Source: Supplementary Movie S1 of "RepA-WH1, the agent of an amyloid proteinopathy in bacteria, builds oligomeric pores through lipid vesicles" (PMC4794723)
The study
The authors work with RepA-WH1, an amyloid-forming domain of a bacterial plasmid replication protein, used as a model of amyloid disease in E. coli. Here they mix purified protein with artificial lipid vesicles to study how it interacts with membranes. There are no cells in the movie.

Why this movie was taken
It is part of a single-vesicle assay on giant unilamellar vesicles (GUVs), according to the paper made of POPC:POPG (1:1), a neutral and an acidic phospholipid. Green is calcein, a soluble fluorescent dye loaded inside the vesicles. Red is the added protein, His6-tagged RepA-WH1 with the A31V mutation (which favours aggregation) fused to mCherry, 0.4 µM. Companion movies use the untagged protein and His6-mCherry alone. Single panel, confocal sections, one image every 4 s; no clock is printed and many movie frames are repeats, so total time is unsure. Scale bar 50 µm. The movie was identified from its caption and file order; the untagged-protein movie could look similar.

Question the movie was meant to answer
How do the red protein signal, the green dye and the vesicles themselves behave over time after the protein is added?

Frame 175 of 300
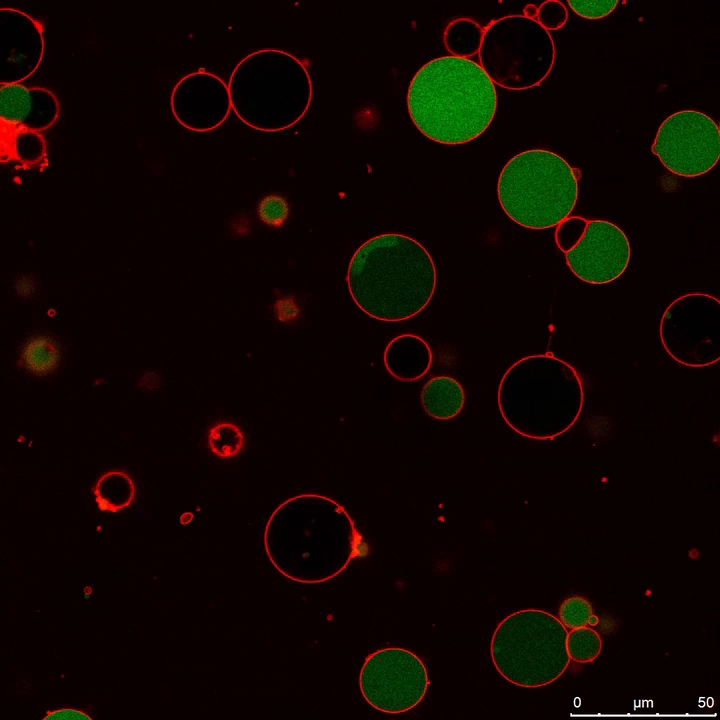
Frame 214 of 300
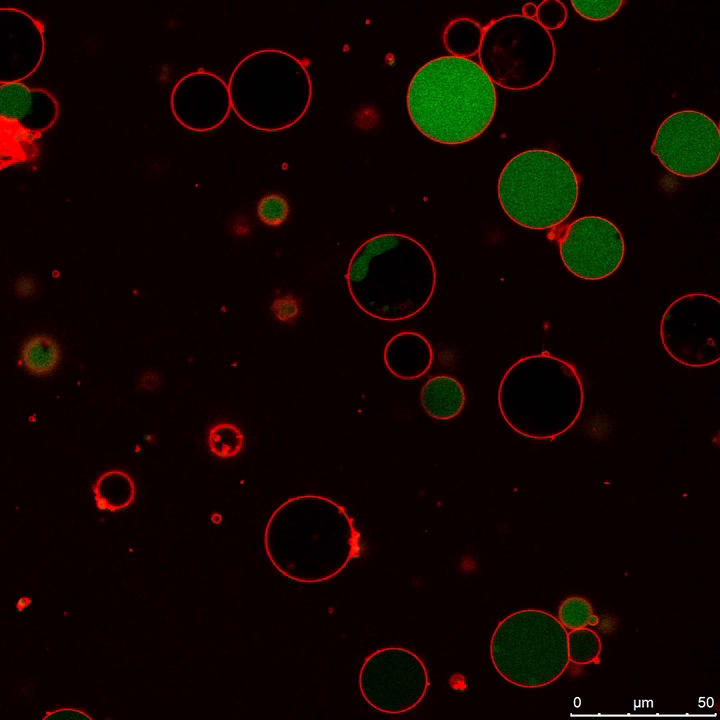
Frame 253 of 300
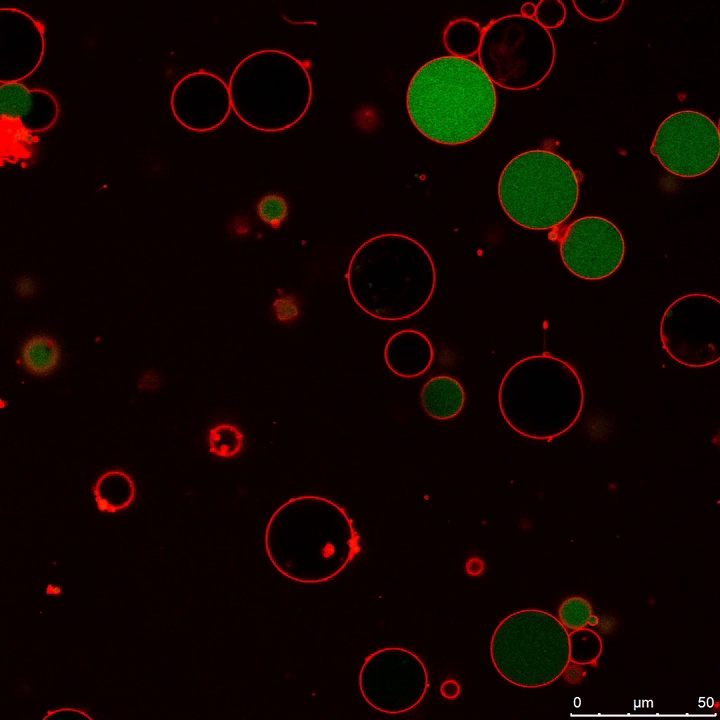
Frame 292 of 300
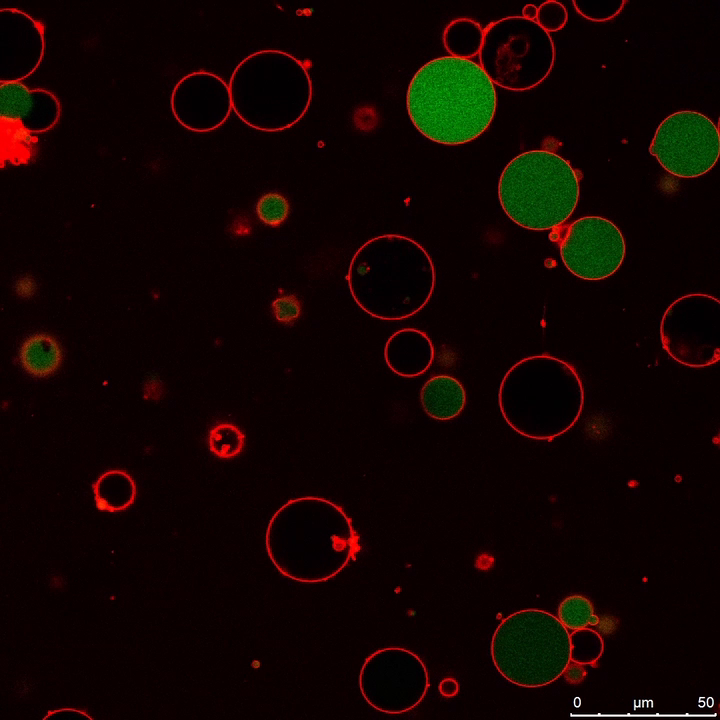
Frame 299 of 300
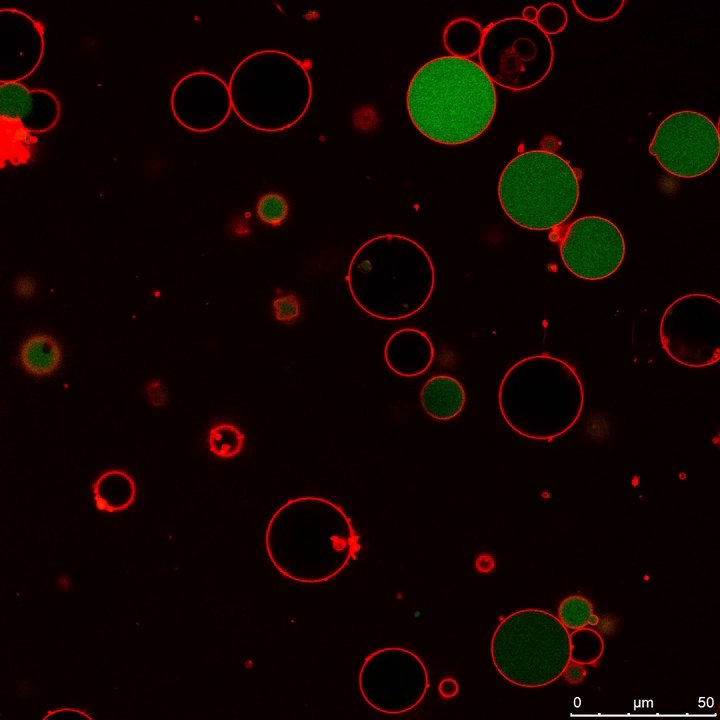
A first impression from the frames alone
Rapid collapse of a drained vesicle at a contact, with both neighbours staying sealed. The vesicle keeps its size for a long time after draining, then shrinks into a beaded mCherry-bright clump in about 30 s while the adjoining vesicle rounds up, moves in and keeps its dye. Leakage and membrane consumption are therefore separate steps, with a long delay between them. Leakage removes the volume constraint, so adhesion or protein bridging could then pull in the membrane. Before collapse its wall bulges into the full neighbour even though it is leaky and should have little excess pressure, so adhesion or membrane tension must hold that shape.

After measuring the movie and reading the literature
Emptied vesicle later crumples between two full ones
In a movie of lipid vesicles exposed to an amyloid-forming protein, 2 of 15 measured emptied vesicles crumpled into protein-bright clumps, one of them in about 28 seconds after nearly three minutes as an empty shell, while the full vesicles they touched kept their dye; what triggered the crumpling is unknown.

Cause cannot be tested here: only protein and dye are labelled, in one plane, with saturating red. What is seen is this. Of 15 drained vesicles measured in Movie 1, 13 kept their wall to the end and 2 collapsed.

The one in question is wedged between two full vesicles. It empties in about 8-12 s, stays as a dark shell for nearly three minutes, then falls from 785 to 196 px in 28 s, frames 169-190 (timing). Its wall wrinkles and buds first and a red clump remains. The adjoining vesicle rounds up and moves about 4 um, while its dye falls no faster than before.

Two parts of the first reading need correcting. Size was not constant: the section shrank 15% in the plateau. And the bulge into the neighbour was not held: its radius of curvature rose from about 6.5 to 17 um before collapse, as expected of a relic of earlier pressure. Adhesion is possible but not required.

A long delay is also not general. The left-edge vesicle, half-leaked and stable, lost its last dye and 25% of its area together, then shrank over about 112 s. So leakage and consumption are separate in time in 1 of 2 collapses.

Contact is unproven: 2 of 8 contacting against 0 of 5 isolated drained vesicles collapsed, no better than chance. A thread vanished as collapse began, but had faded three times before without effect.

My preferred account, condensation of a leaky membrane by bound protein, has evidence against it too. Two vesicles gained much red and did not collapse, and the collapsing one gained only 7% in the two minutes before. Bursting of charged, possibly oil-containing membrane remains a rival. I put condensation at about 45%.

The nearest opened paper, on melittin, describes 'phased shrinkage' of PC/PG liposomes into condensed aggregates. New here is only the prionoid and the timed, sealed-neighbour example.

The source paper does not report it. Its text says appearance was unaltered, and the Fig. 5 caption relies on persisting diameters; Figs 3 and 4 show rim aggregates. Figs 1, 2, 6 and 7 were not opened. Most vesicles do persist, so the paper's main claim stands with exceptions. Movies 2 and 3 gave no collapse but are weak tests. A lipid label, z-stacks and a larger census would decide.

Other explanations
1. Adhesion or bridging by neighbours (20%). For: both collapses are at contacts: 2 of 8 drained vesicles in clear contact (wedge, left-edge, A, B, C, K, L, Q) versus 0 of 5 isolated (D, E, F, G, J); H and I carry small attached vesicles or a thread and were unclassed (contacts by eye). Against: 6 of 8 in contact did not collapse; 2/8 versus 0/5 is not distinguishable from chance (Fisher one-sided about 0.36, hand calculation).
2. Tether release or movement (15% as a trigger). For: thread lost in the same images. Against: thread was equally faint at images 24, 36 and 42 without collapse; vesicle movement could carry it out of plane.
3. Bursting/pore expansion of charged, possibly oil-containing membrane (15%). For: POPC:POPG 1:1 vesicles collapse after poration, oil makes it worse, these GUVs were made through mineral oil; sudden dye and area loss in the left-edge vesicle fits. Against: 28-112 s here against milliseconds there.
4. Slid out of plane (<5%). Against: red gathers in the plane, neighbour moves into the gap and rounds, upper neighbour centre shifts <0.3 px.
5. Splicing: excluded by strict triplets.
6. Bulge held by adhesion or tension: weakened, since curvature relaxed ~2.6-fold before collapse; residual adhesion not excluded.

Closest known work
Nearest, opened: PMC3705284, melittin on giant PC/PG liposomes, 'phased shrinkage': small surface particles, rapid size loss, condensed peptide-lipid aggregates linked to beta-like structure and PG. Same: acidic lipid, aggregating pore-former, surface particles then shrinkage. Left as new: a prionoid protein, dye loss timed before collapse, sealed neighbours at contact, in one vesicle.
PMC8188222 (opened): POPC:POPG 1:1 GUVs burst to tubes or stay leaky after electroporation or detergent; milliseconds, no protein.
PMC10919074 (opened): oil residues and charge asymmetry destabilise porated GUVs; a confounder.
Listings only, not opened: PMC5378768 (RepA-WH1 toxicity), PMC9966869 (peptide aggregates anionic vesicles), PMC3261509 (vesicle adhesion strength).

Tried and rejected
First census failed through a coordinate offset, redone in a check. D's fitted radius (17 -> 12.5 px) was distorted by lumps; outer area is used. L entered the plane late, so only its size after draining is meaningful. I and F lost a little radius (44.7 -> 42.0, 43.1 -> 41.7 px), not counted as collapse. Tether traces in a check and the upper trace in a check were contaminated by wall movement. The green vesicle near (360,600) blurs while still green and probably leaves the plane; not counted. Other drained vesicles at the frame edges were not measured. Neighbour volume conservation was not computed.

